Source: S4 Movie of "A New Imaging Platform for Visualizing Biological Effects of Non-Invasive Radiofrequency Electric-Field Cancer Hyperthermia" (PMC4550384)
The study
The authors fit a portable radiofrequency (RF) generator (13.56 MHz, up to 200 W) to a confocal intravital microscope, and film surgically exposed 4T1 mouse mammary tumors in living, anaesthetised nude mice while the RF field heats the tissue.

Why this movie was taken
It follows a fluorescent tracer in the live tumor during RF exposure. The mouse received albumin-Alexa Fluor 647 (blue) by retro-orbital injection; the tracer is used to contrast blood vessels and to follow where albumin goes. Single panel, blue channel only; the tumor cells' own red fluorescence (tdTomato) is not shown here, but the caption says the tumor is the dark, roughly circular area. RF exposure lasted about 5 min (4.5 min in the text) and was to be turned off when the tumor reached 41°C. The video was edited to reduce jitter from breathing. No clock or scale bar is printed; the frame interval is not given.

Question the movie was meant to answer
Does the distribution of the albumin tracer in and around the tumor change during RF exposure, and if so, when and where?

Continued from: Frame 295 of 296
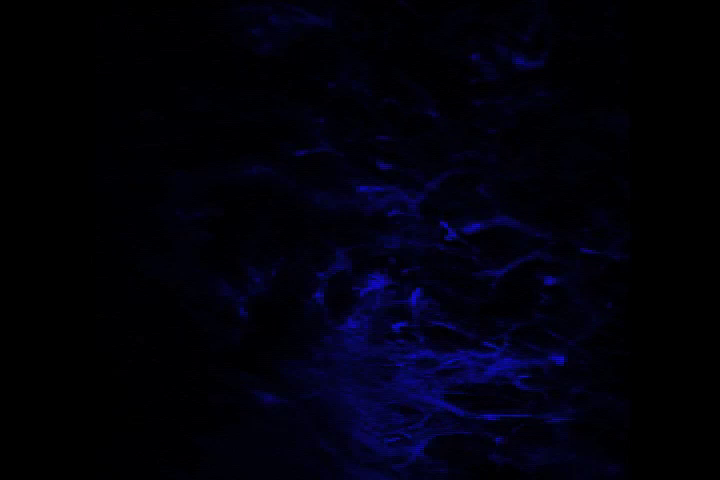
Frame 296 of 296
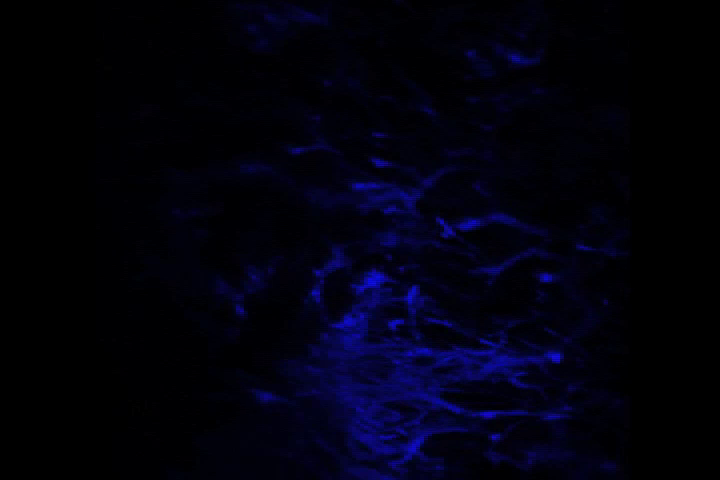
The lower network partly regains its albumin signal in a single frame, so the sharp dimming just before was at least partly transient rather than a lasting loss of perfusion or tracer. The fine, curved streaks and the haze around them return together, while the arch, the Y and the forked vessel change little and keep their paths. The whole network also shifts slightly, so tissue motion, probably a breath, explains this better than vessels refilling or suddenly leaking.

Haze that returns this quickly cannot be used to judge seepage. Some albumin may already lie between these fine vessels, but unresolved or deeper capillaries would look the same.

The movie therefore ends with the tumor's vessels mostly lost from view and several vessels of the starting network visible again, displaced together. The tumor still carries a little more albumin signal than at the start, in faint vessels and a weak haze, although its tdTomato is dimmer. A small real gain is possible, but heat-driven changes in flow or permeability cannot be separated from movement in depth.

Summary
Plasma albumin stays largely within blood vessels unless it crosses endothelium, so the tracer reports both perfused vessels and leakage. The companion recording of this field (S3 Movie) shows that tdTomato-labelled tumor cells fill the large dark area beside the vascular network. At frame 1 albumin outlines curved, forked and long vessels outside the tumor and almost nothing inside it. By frame 153 many of those network vessels have faded, while a Y-shaped vessel and short branches brighten within the tumor. An arch forms across the tumor by frame 202 and is continuous by frame 239. From about frame 250 the tumor vessels fade, the whole tissue slides one way by roughly a tenth of the field, and vessels seen at the start return along their old paths from about frames 274–282, before most signal falls by frame 295.

Tumor-cell tdTomato, which cannot flow or leak, more than doubles and then falls below its starting level over the same course. Movement in depth therefore probably explains most of the exchange, although altered flow or permeability may contribute.

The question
The movie answers this partly. The visible albumin distribution clearly changes. Mean signal over the tumor rises about ninefold from frame 1 to a peak around frames 220–256, then falls to about twice its starting value by frame 296; over the network outside, it changes far less until the final fall. Nearly all the gain in the tumor is vessel-shaped. Between vessels, a faint haze appears by about frame 99 and stays at a few percent of full signal, unlike the broad patches that spread through a tumor after 30 min of RF in the companion S5 Movie. Haze along the tumor's lower margin grows, shifts toward the network and fades.

The authors' S3 caption reads this recording as enhanced albumin perfusion into the tumor. Some real gain is possible: albumin keeps rising after tdTomato levels off near frame 153, and when tdTomato is back at its starting level, near frame 282, the tumor shows several times more albumin than at frame 1. But the slice in view has changed, and tdTomato may have bleached, so leakage or added flow remains unproven. The movie has no unheated control, RF on/off marks, temperature readout or depth series.

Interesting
First, early vessels reappear late after a long absence. Heated tissue may swell and later relax, or anaesthesia, breathing or refocusing may move it. Thermal expansion and real-time refocusing are both described for this kind of RF imaging [PMC4927593]. I am confident of the movement but unsure of its cause. Repeated z-stacks with temperature recording and sham RF would test this.

Second, the arch crosses the tumor and reaches the network's fine vessels by frame 239. It could be a feeding or draining trunk; overlap in depth makes the connection uncertain. Three-dimensional imaging and tracking of labeled red cells would reveal its connections and flow direction.

Third, two compact clusters beyond the tumor look much fuller at frames 123 and 239 than at frame 1, then dim by frame 296. They could be dense capillary tufts, pooled blood or trapped albumin. I favor vessels, with low confidence. An endothelial label with a second, larger tracer at matched depth would separate these.

